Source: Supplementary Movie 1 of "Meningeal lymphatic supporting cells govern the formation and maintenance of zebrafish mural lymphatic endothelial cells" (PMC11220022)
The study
The authors examine cells of the zebrafish leptomeninges (inner brain coverings) that express the gene ependymin (epd), and ask how these cells relate to nearby blood vessels and to mural lymphatic endothelial cells, which are single lymphatic-type cells on the brain surface.

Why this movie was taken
It is part of the basic description of epd-expressing cells in early development. A live Tg(epd:EGFP; kdrl:mCherry-Ras) embryo, with no ablation, is filmed from about the 18- to the 24-somite stage. Green is EGFP driven by a 3.9 kb epd promoter. Magenta is membrane-targeted mCherry in kdrl-expressing blood vessel endothelial cells. Single panel of the head region; a related still in the paper is a lateral view, so this is probably lateral too. One frame every 20 min for 180 min; the printed clock (hours:minutes) runs from 00:00 to 03:00. Scale bar 200 µm.

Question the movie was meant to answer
Where are epd:EGFP-positive cells in the head at these stages, and what, if anything, changes about them over the three hours?

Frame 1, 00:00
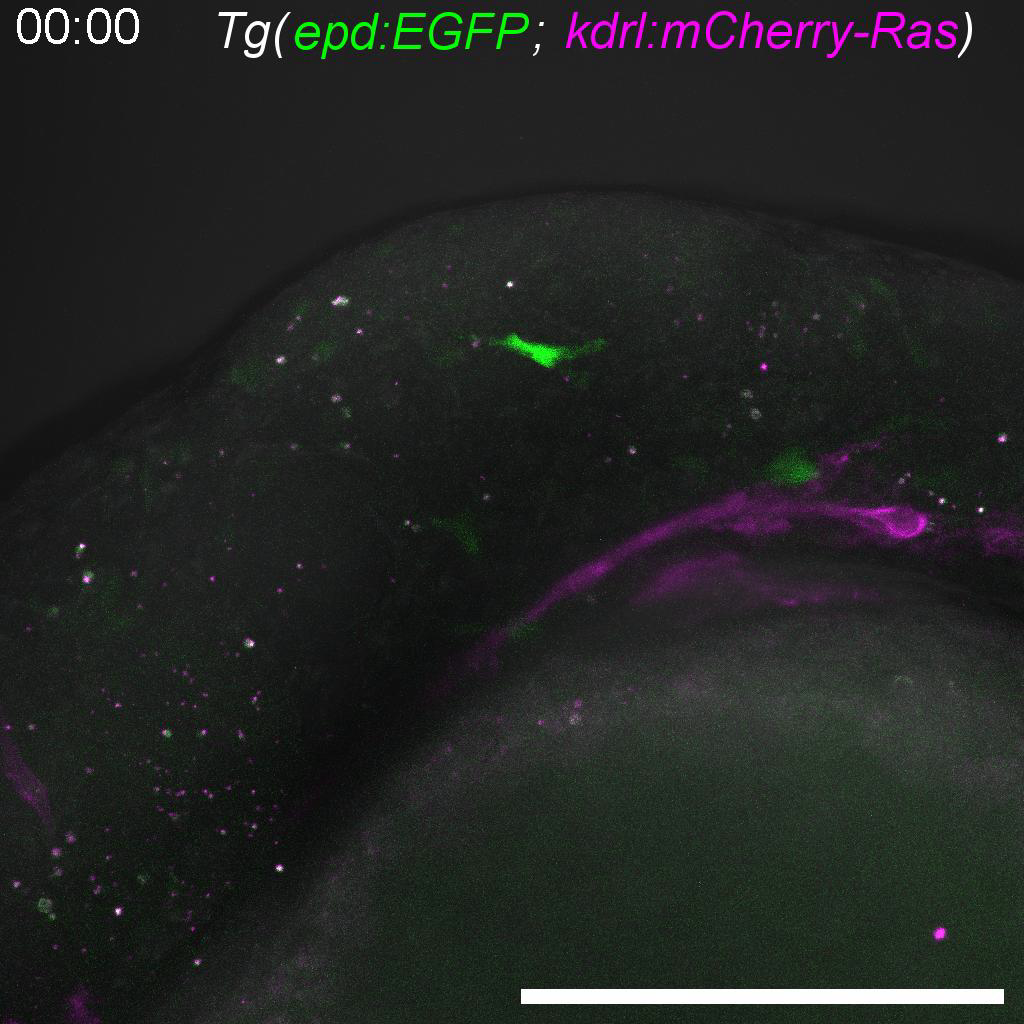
The leptomeninges are thin coverings that later wrap the brain. In older zebrafish their epd-expressing barrier cells are related to, but distinct from, meningeal fibroblasts, and ependymin itself is a cerebrospinal-fluid glycoprotein (PMC12047863). In this embryo, EGFP reports cells that have activated the epd promoter fragment, while membrane mCherry outlines the endothelial cells building the first head vessels. From other work, cranial meninges draw on neural crest and mesoderm, both of which supply migratory cells to the head at about this age. A different, 5 kb epd line is first seen in the head only at about 54-60 hours (PMC12047863), so a labelled cell this early is not yet proven to be a meningeal cell. The movie asks where epd-positive cells first appear, and whether they multiply, move or associate with vessels.

At about 18 somites, epd expression is sparse. One strongly expressing cell lies over the brain, probably the midbrain, well away from the labelled endothelium. It is stretched to roughly 50 µm with a process at each end, a shape suggestive of a spreading or migrating mesenchymal cell, though one frame cannot show movement. A dimmer, rounder cell sits beside the endothelium, and a few fainter patches may be cells just starting expression or lying out of focus.

The endothelial cells already form a cord between brain and yolk, with thin extensions and a rounded, membrane-outlined cell. Circulation normally begins later, near 24 hours, so this network is probably still assembling without flow. Small specks bright in both channels are probably autofluorescence or debris, not epd cells.

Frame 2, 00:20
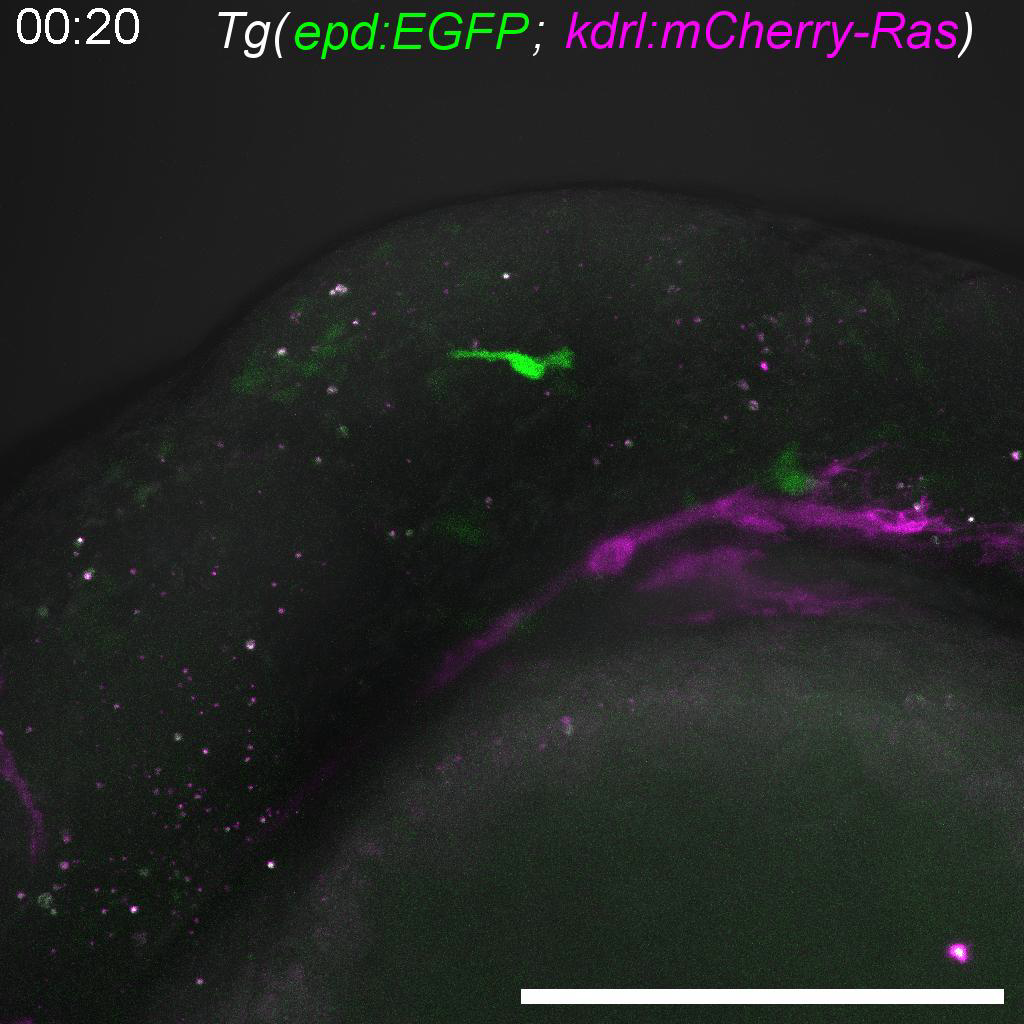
The strongly epd-positive cell is behaving like a motile mesenchymal cell, which supports the earlier suggestion. Its process facing away from the dimmer epd cell lengthens by about 15-20 µm, while the opposite end draws in and the cell body shifts by only several micrometres. Nearby specks move less and in a different direction, so embryo growth or drift does not explain this. Actin-driven protrusion at the front with contraction at the rear is the probable mechanism.

The dimmer epd cell stays beside the endothelium but puts out a blunt projection away from it, so it too is changing shape. Faint epd patches over the front of the brain look slightly clearer, through either rising expression or a focus change.

The endothelial cells are also remodelling. One swells into a rounded body midway along the cord, perhaps rounding to divide or moving along it, while the earlier rounded cell gives way to an irregular, branched outline. No endothelial division is resolved.

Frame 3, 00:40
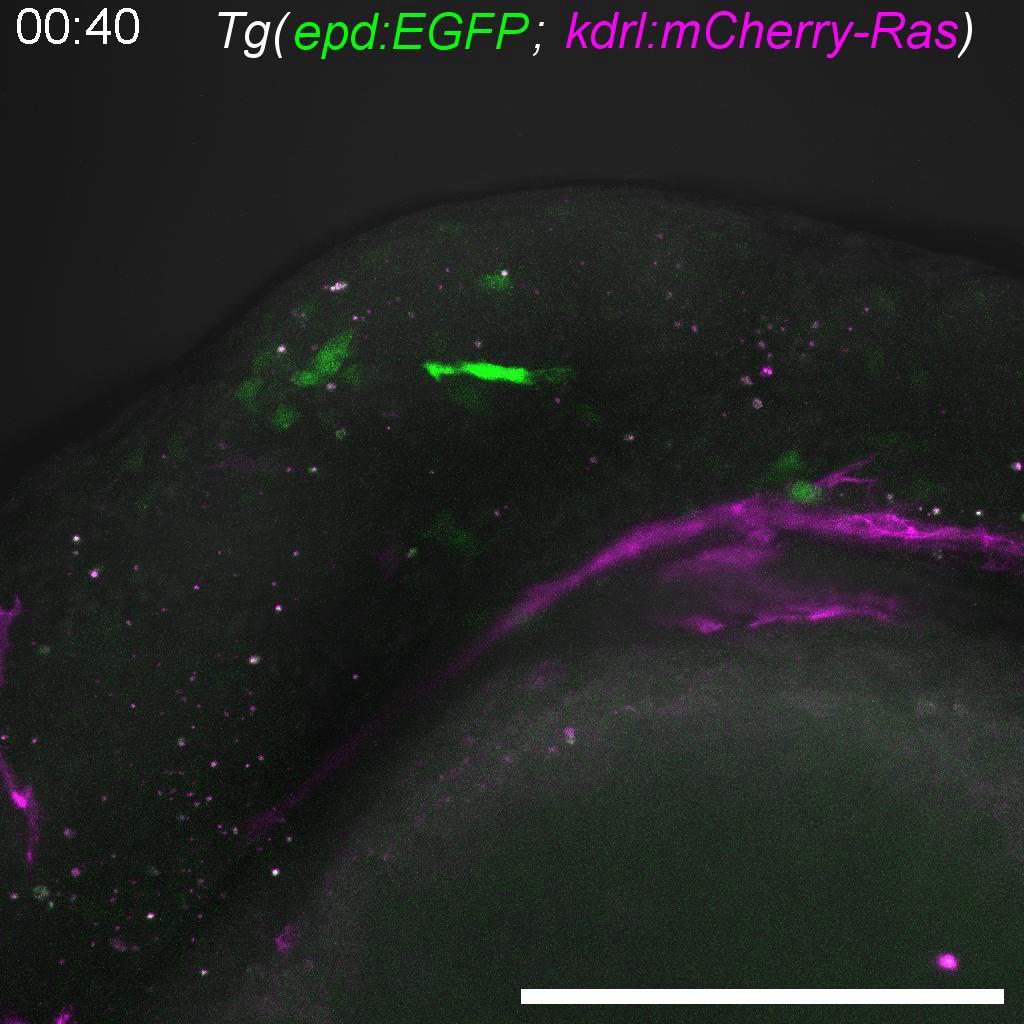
The strongly epd-positive cell is now translocating. Its cell body moves about 15 µm into the process it extended earlier, the leading tip advances about 10 µm, and its rear end draws in. Faint signal remains just behind it, where a dim patch already lay before, so this is more likely a separate dim epd cell than a process left behind. Nearby specks barely shift, so this is migration at roughly 40 µm/h. A front that reaches out first and a body that follows fit protrusion, adhesion and then contractile pulling.

Over the front of the brain, the hazy patches resolve into a cluster of separate epd-positive cells, and another appears near the dorsal surface. Rising EGFP in cells already there is probable, but arrival or a focal shift could contribute. The dim cell by the endothelium is now a round body beside a fainter patch; retraction, division or two overlapping cells could explain this.

The swollen endothelial cell has flattened into a smoother cord without visible daughters, leaving division unproven. Another endothelial cell at the front of the head sends a process dorsally, consistent with vessel assembly.

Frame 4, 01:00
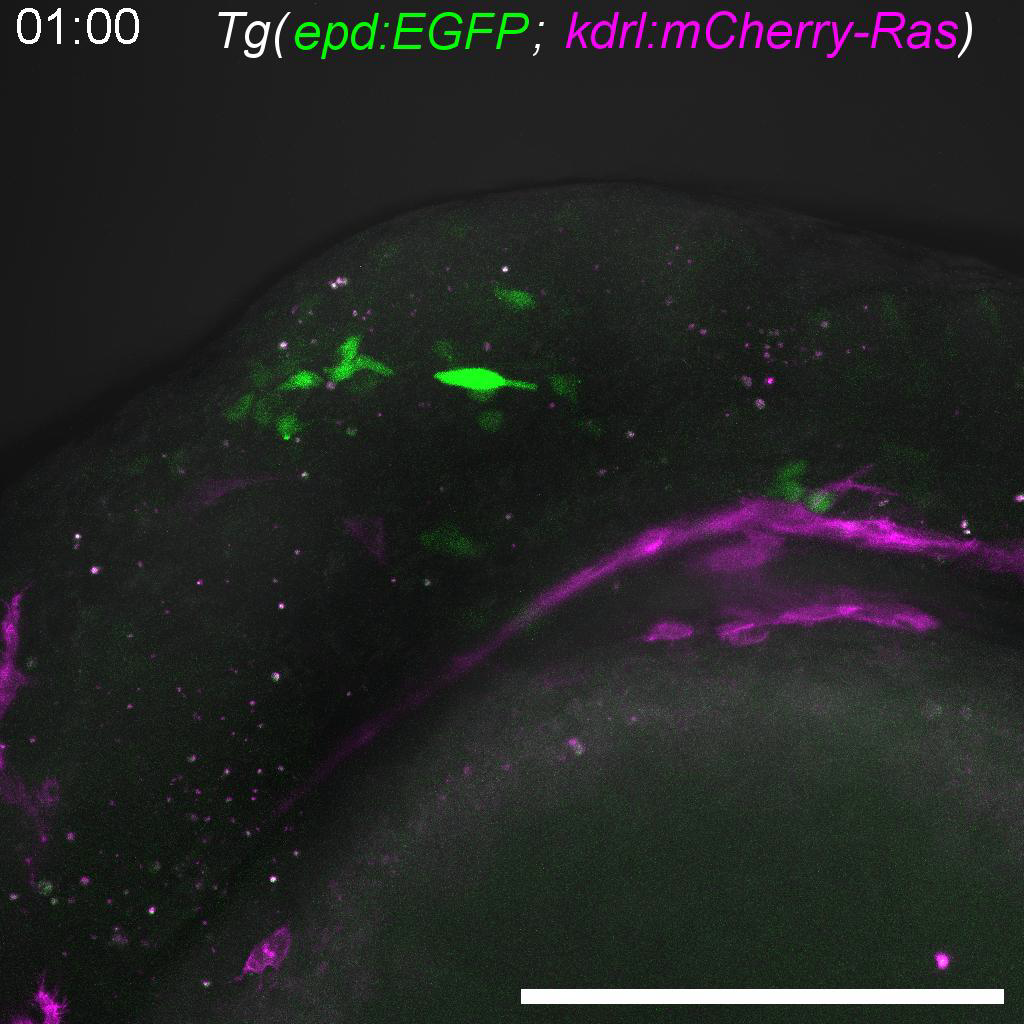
The strongly epd-positive cell appears to be in the catch-up phase of its migration. Its front draws back by about 5 µm while its body rounds into a spindle and shifts about 10 µm forward, leaving a thin tail; rear contraction is a probable cause. The dim epd cell just behind it stays separate.

The cells over the front of the brain are brighter and better resolved, their summed EGFP roughly doubling. One is now branched and points a process toward the strong cell, suggesting active mesenchymal protrusion. Rising EGFP is likely, though focus may contribute. The dorsal cell shifts about 10 µm backward and ventrally, past a nearly stationary speck, so epd cells do not all move in one direction.

Two abutting epd cells now resolve beside the endothelium, favouring overlap over division, but contact with the vessel cannot be confirmed in this view.

Near the yolk, an isolated endothelial cell sits about 15 µm farther forward and another shows a ring-like outline. Faint, separate endothelial cells also become visible dorsal to the probable eye, consistent with vessel assembly by motile endothelial cells.

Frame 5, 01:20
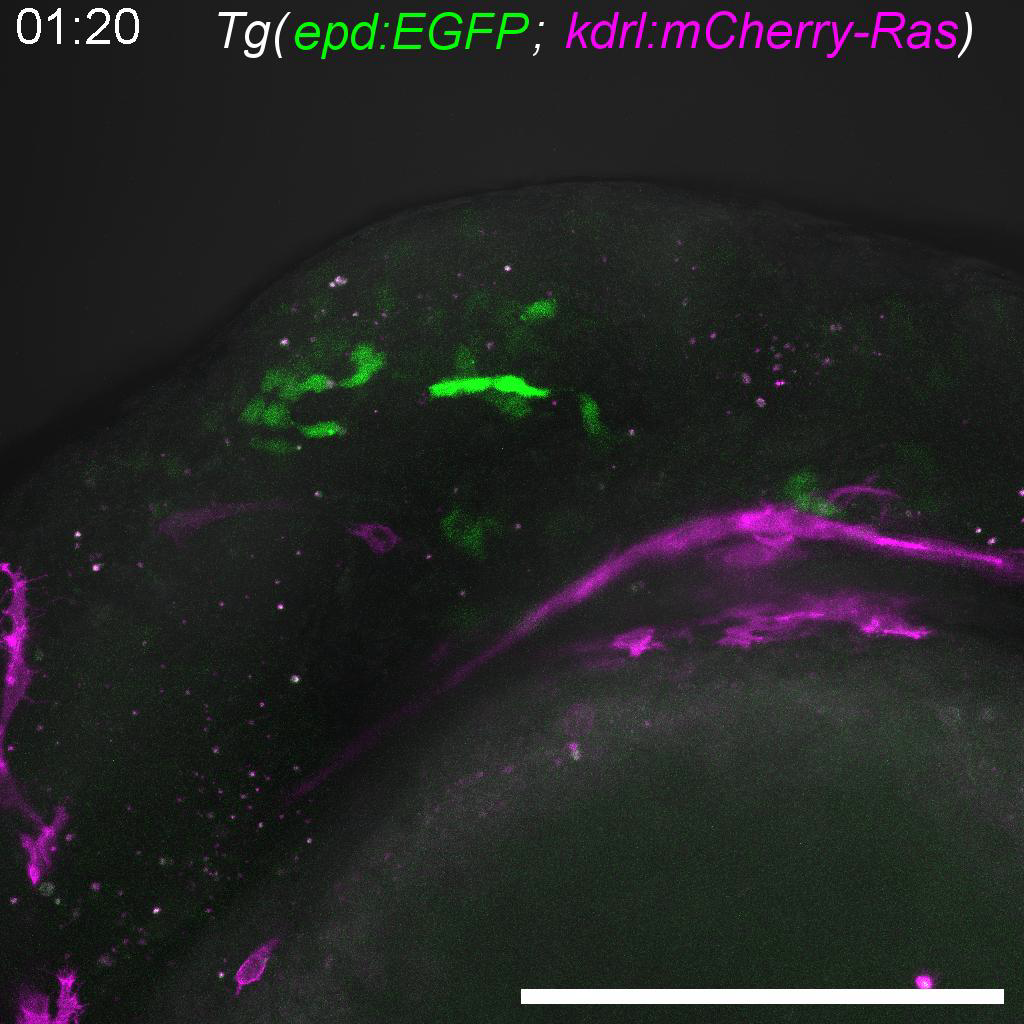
The strongly epd-positive cell has stretched rather than continuing forward: its bulkiest part shifts about 15 µm back into the thin tail, while its forward end barely moves. That weakens the earlier "catch-up" reading, because the supposed tail could have been a new leading process. Repolarization is probable, though a slight waist leaves overlapping cells or division possible.

Several other epd cells also shift backward past nearly stationary specks. The dorsal cell travels another 10 µm or so backward and ventrally, and an elongated cell lies behind the strong cell, either the dim neighbour having moved or a fainter one brightening. The front cluster has elongated, and its branched cell no longer points toward the strong cell, so that process was transient.

The epd pair remains beside the endothelium without spreading along it. Near the yolk, the isolated endothelial cell advances another 15 µm forward and becomes spiky, consistent with protrusion-driven vessel assembly.

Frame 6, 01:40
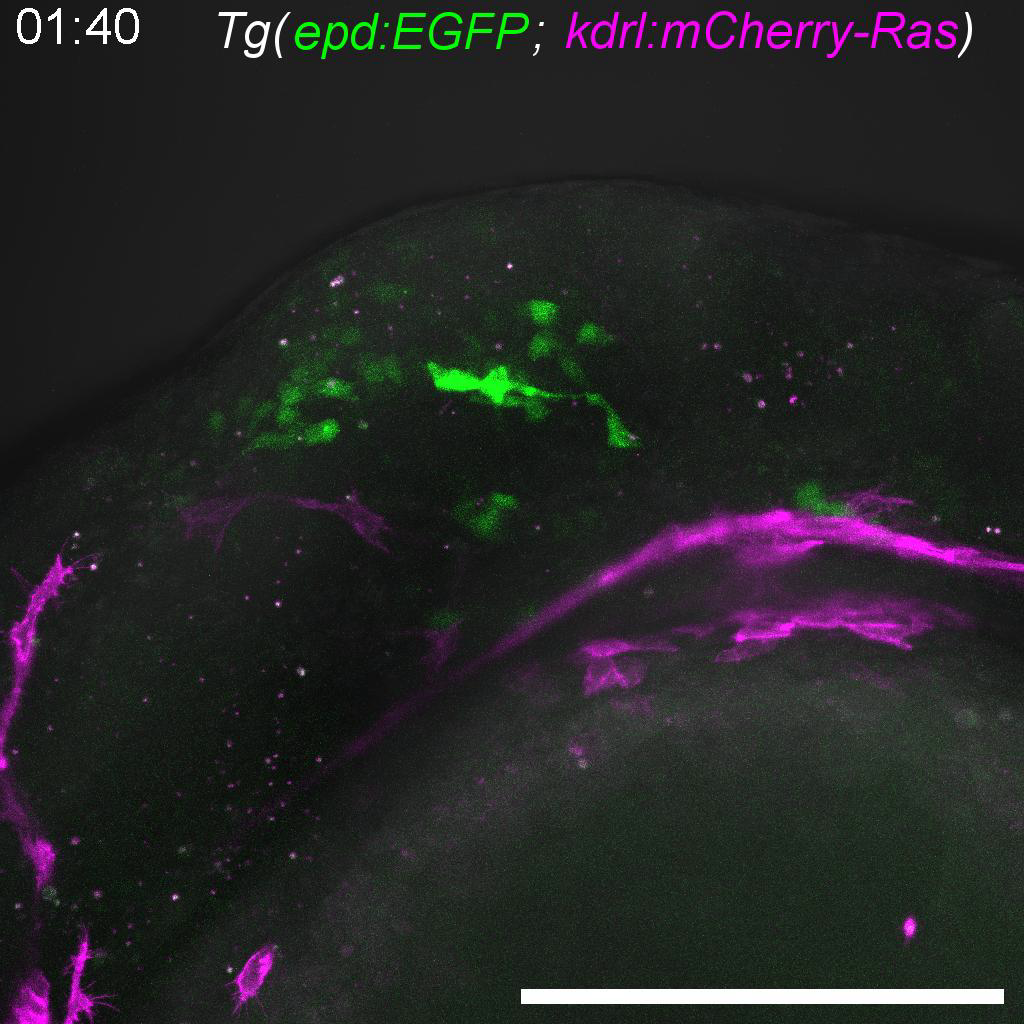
More epd-positive cells now lie over the brain, and the population looks increasingly like dispersing mesenchyme. Several additional cells appear near the dorsal cell, while the front cluster resolves into many dimmer, rounder cells. Rising EGFP and cell arrival are both plausible, but 20-min sampling and a focal shift prevent tracing each one, and no division is resolved.

The elongated cell behind the strong cell moves another 10-15 µm backward and ventrally, with a broadened far end. A thin strand of about 25 µm now joins the two, possibly a retraction fibre, a contact process or a remnant of division. The strong cell's forward end holds position while its body becomes knobbly, so repolarization remains unproven.

Two endothelial cells at the front of the head now appear linked by an arching process, and a nearby filopodia-bearing sprout extends dorsally and backward, consistent with vessel assembly by tip-like cells. Behind the probable eye, a short endothelial branch rises from the cord and already reaches a faint epd cell that was there before it, so the nearness need not mean recruitment. Most other epd cells remain away from endothelium. Beside the cord, the lower cell of the pair tapers backward along the vessel, without the pair forming a lining.

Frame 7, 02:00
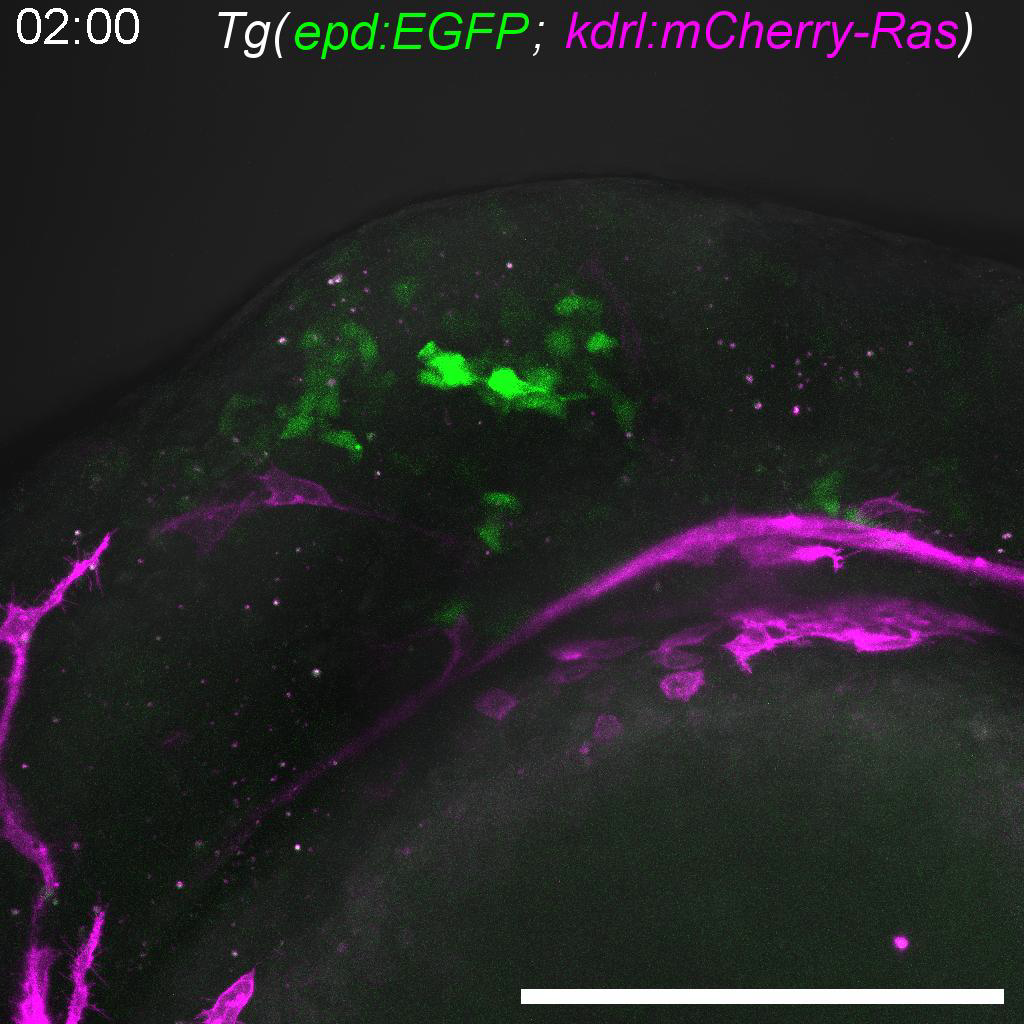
Endothelium now appears behind the dorsal epd cells: a very faint strand, absent at 01:40, runs beside them, mostly within about 10 µm in projection. The epd cells were visible there first, but the strand may also be coming into focus.

The most strongly epd-positive structure is now two compact bodies about 25 µm apart, joined at most by a narrow bridge. This follows the waist and knobbly stage, so it fits late division or two overlapping cells separating, and weakens the single repolarizing cell reading. No mitotic figure is visible. Behind it, the thin strand is largely gone and the elongated cell is much dimmer. EGFP is stable, so movement out of focus is likelier than promoter shutdown. The front cluster now extends further dorsally as irregular, overlapping cells, still suggesting loose mesenchyme.

Near the yolk, a clump of kdrl-positive cells gives way to several separate rounded cells. They may be dispersing angioblasts, or early myeloid cells retaining label. The adjacent endothelial sheet has a spiky front. The head sprout lengthens by roughly 20 µm dorsally and backward, and the short branch behind the probable eye lengthens alongside the faint epd cell it had already reached.

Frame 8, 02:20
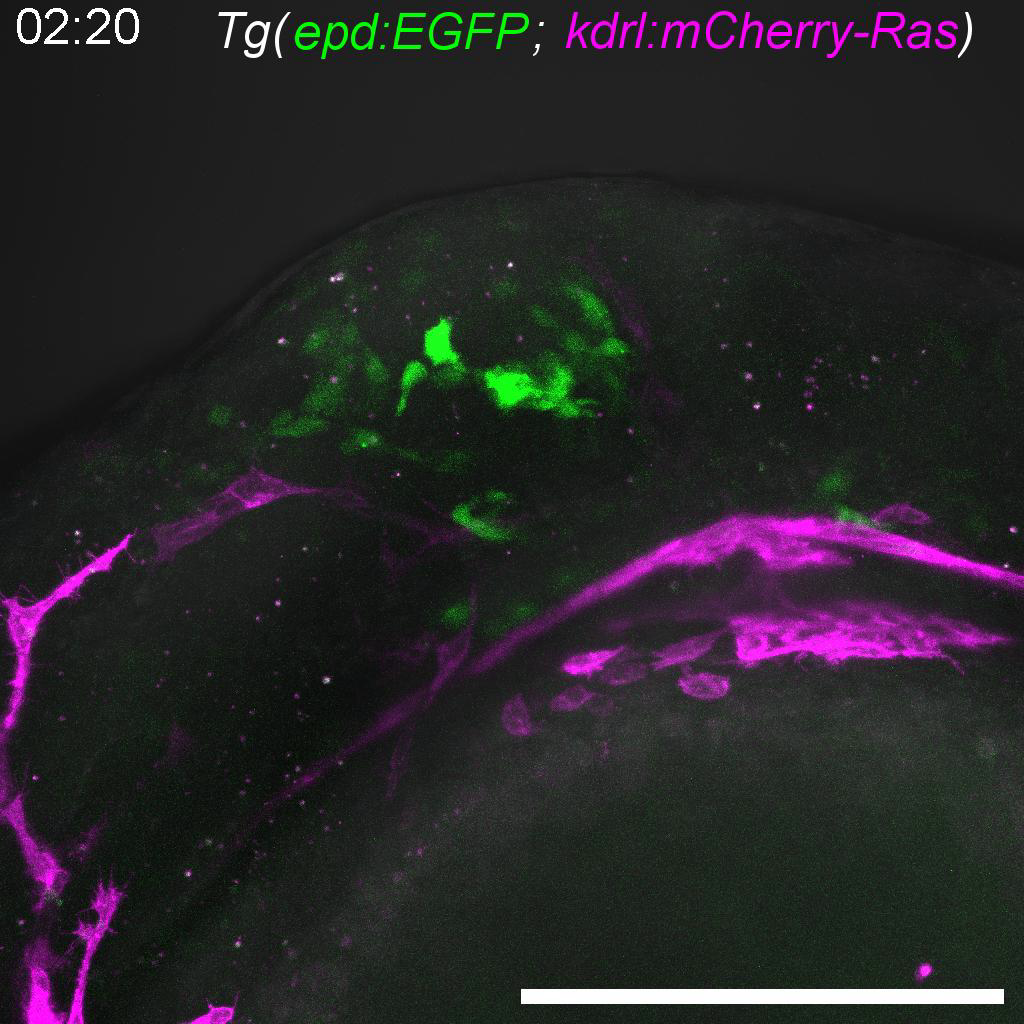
The most strongly epd-positive structure now consists of clearly separate motile cells. The two bright bodies are about 35 µm apart with no visible bridge; the forward one has moved about 10 µm dorsally, and a thin-tailed cell lies just ventral to it. That cell may have peeled away from the lobed forward body or been hidden beside it, so separation of overlapping cells and recent division both remain possible.

Other epd cells are elongating, some of them along endothelium. The rounded dorsal cells now form an arc of stretched cells running roughly 5 µm in front of the faint dorsal strand, and the lower epd cells beside the cord form a streak nearly 30 µm long, parallel to it. Shared alignment could reflect contact with the vessel or a common tissue boundary. The two patches between brain and cord are replaced by a crescent. An endothelial process now ends near that crescent, but the epd cells do not line up along it.

Around the probable eye, the endothelium extends without an epd lining: the head sprout nearly closes the gap to its neighbour, and the short branch grows roughly 15 µm past the faint, nearly stationary epd cell. The rounded kdrl-positive yolk cells become more spindle-shaped, but part of their displacement matches local yolk drift.

